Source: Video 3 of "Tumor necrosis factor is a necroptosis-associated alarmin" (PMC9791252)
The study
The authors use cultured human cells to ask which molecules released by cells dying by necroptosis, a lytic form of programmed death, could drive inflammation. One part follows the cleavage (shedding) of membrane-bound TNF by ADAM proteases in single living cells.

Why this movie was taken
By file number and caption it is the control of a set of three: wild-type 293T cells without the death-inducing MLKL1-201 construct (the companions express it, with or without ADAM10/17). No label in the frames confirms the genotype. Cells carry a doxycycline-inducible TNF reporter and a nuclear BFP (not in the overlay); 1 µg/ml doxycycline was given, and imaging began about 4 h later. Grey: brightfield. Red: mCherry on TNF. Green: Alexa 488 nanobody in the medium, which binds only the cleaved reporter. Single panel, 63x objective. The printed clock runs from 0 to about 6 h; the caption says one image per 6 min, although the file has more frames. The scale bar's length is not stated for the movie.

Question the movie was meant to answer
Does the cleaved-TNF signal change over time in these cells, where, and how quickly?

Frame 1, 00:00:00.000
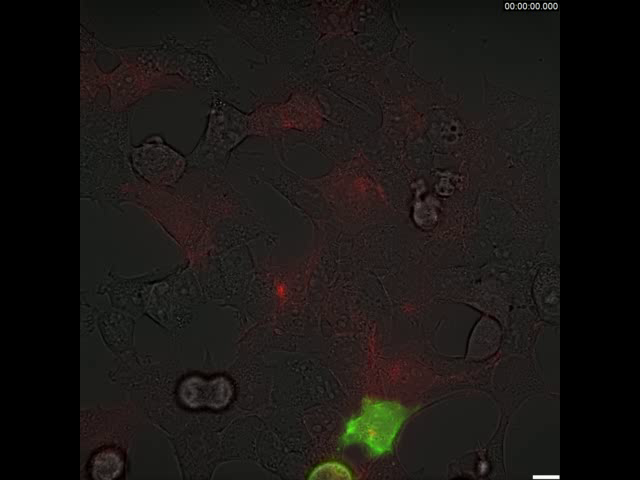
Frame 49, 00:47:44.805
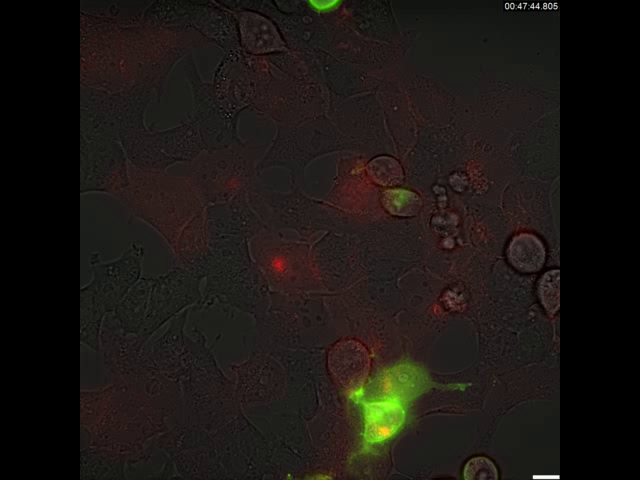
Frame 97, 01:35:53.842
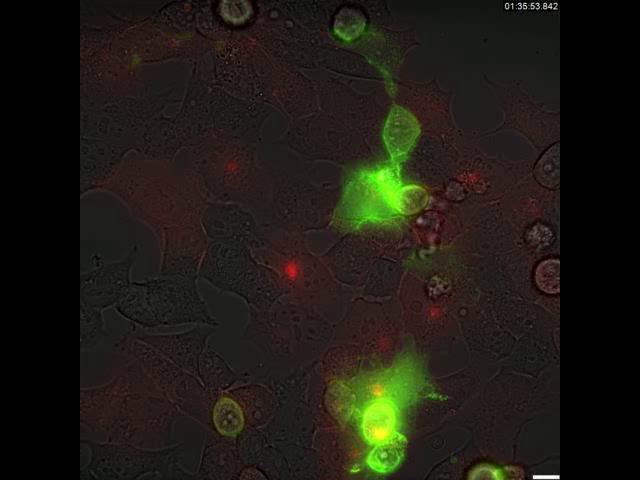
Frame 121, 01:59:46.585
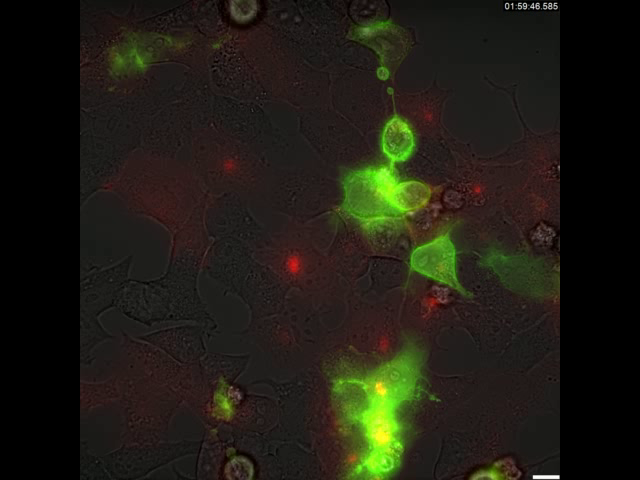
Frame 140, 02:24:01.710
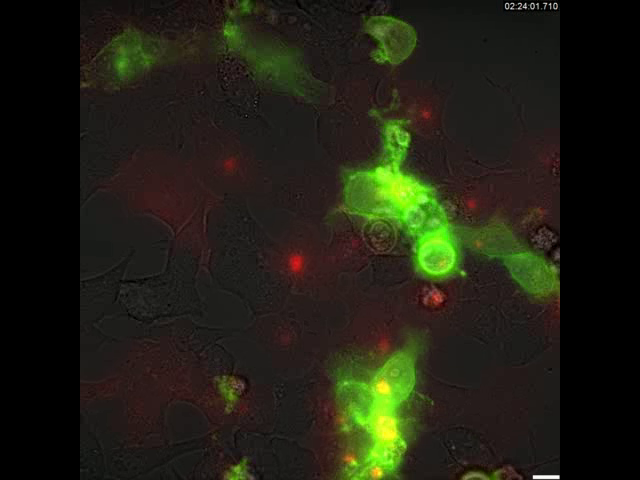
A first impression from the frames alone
Cleaved TNF starts at one focal spot and then spreads over the cell. In at least four unconnected cells the first nanobody signal is a single speck: at a process tip (about 12 min), at one side of a paired cell next to a blebbing body (about 24 min), at a tail (66 min) and as a patch on a flat cell (96 min). In several, the whole cell is labelled one to four time points later. Uniform reporter delivery and uniform protease activity would predict an even rise. Focal onset suggests local delivery, local lipid scrambling or local ADAM activation that spreads. A static membrane fold that holds more membrane is the simple alternative.

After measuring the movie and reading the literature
Cleaved TNF first appears patchily in some cells
In 5 of 11 measured cells the first clear sign of TNF being cut was a small patch rather than an even glow, but 6 of 11 lit up evenly, the cause is untested, and the movie filed as the control appears to show dying cells.

The tests that would name a cause, a membrane dye, faster imaging and a PS or ADAM sensor, are not in these files. What can be asked is whether the first cleavage signal is patchy and whether it widens.

The reporter leaves a membrane stub that the nanobody binds only after TNF is cut. The specks the first reader saw are real: a process tip, both sides of a rounding pair, a contact near the lower edge and a flat upper-left cell, each lasting more than one independent time point. A fixed threshold makes any cell look focal, so I asked whether each early image was just a dimmer copy of the later one. In 5 of 11 cells it was not (0.22-0.41 of the expected area); in 6 of 11 it was (0.86-1.09). Four of the five named sites were focal but only one of six that I added, so this is not a rate for the population. Faint early patches below the test floor could change the count the other way.

Widening is mixed. Two of five focal sites enlarge at a roughly steady peak, most clearly the flat cell, about 700 to 3000 pixels in 48 minutes. One widens as it dims, one shrinks before the sheet lights, and one grows with its brightness. None proves a single front.

Red reporter was raised at onset at the four named focal spots, but beforehand at only two. Equally red pixels elsewhere were nearly unlabelled, yet this was also true of evenly starting cells, so it does not favour local activation. Dense or folded membrane is the simplest account; local activation and transfer of labelled membrane remain open. Sticking to debris is unlikely, since Video_1 holds many dead cells and only two strong single-time-point dots.

The figures change the setting. By eye, this movie at 4 h 30 is the panel labelled WT MLKL1-201, and one of its cells is the Fig 5C example; Video_1 matches the ADAM-deficient panel, leaving Video_2 as the probable control. So these cells are probably necroptotic. One of two cells measured in Video_2 also starts focally, before it blebs.

The paper plots cell averages and one evenly brightening cell; the Fig S4 panels were not viewed. In the Fig 5C strip, faint early label covers the cell where the compressed movie first shows a patch. The nearest opened precedent is MLKL hotspots at contacts, with Annexin V nearby; the earlier reporter paper describes membrane gain only, in the passages read. What is new is the patchy first cleavage signal in a subset of cells, not its mechanism.

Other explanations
1. Local ADAM activation or reporter delivery that then spreads, about 20%. For: 2 of 5 focal sites widen at roughly steady peak. Against: 6 of 11 cells even; one focal site shrinks; the tail dims as it widens; no membrane normaliser.

2. Labelled membrane from neighbours, or internalised nanobody, about 20%. For: spots at contacts; the lower pair spot grows into an internal-looking shape; free green dots exist (Video_1, 0 and 216 min). Against: dead debris in Video_1 stays unlabelled, so dead debris does not simply bind the nanobody. Transfer of already cleaved reporter is not excluded.

3. Pure display or compression artefact, about 5%. Against: peaks of 36-84 over a t0 background of about 2-3, lasting over several time points. It contributes to the faintest specks.

4. PS scrambling or MLKL hotspots as trigger: part of rival 1, untested. The paper finds C-tag signal precedes Annexin V by a mean of 24 min, but says PS below detection cannot be excluded. The one focal cell in Video_2, if that is the MLKL-free control, argues against an MLKL requirement.

Setting: Fig 5A's WT MLKL1-201 panel matches this movie at 4 h 30, Fig 5C matches its cell beside a blebbing body, and Video_1 matches the ADAM-deficient panel. Video_2 is then the control by elimination and by its late signal. These matches are by eye; no numerical registration was done.

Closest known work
Nearest opened: PMC7305196 (passages). In necroptosis phospho-MLKL gathers as typically 1-2 hotspots per cell, 0.5-3 um, mostly at cell contacts, with intense Annexin V near a hotspot and damage passing to neighbours. Same: focal, contact-biased membrane event in necroptosis. Different: MLKL and PS, not TNF cleavage; HT29 and HCC2998 cells.

PMC7939438 (opened, passages): same reporter and nanobody in live 293T cells, one image per 30 min; ADAM-dependent gain at the cell membrane. No focal start in the passages read.

PMC4866515 and PMC6927242 (abstract openings only): PS exposure needed for ADAM17 and ADAM10 shedding. PMC5501695 (abstract opening only): PS exposure and vesicles in necroptosis.

Left as new: a patchy first TNF-cleavage signal in 5 of 11 cells here and 1 of 2 in Video_2. Searches on local shedding found no such report.

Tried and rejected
- Fixed green threshold: made every one of 18 boxes look focal, because a rising cell crosses it first at its brightest point. Replaced by the scaled-image test.
- A travelling front in the process-tip cell: tip 12-24 min, process 30 min, body 36 min. The tip dims before the process lights and the bright neighbour overlaps the body; no speed claimed.
- Green/red ratio as fraction cleaved, and unlabelled equally red pixels as evidence for local activation: red includes internal reporter, and evenly starting cells give the same result.
- Boxes that caught other signal in a check (upper-left diagonal at 60 min, late cell at 96 min, column top at 84 min) were not used for onset.
- Numerical registration of figure panels to movies: not done.

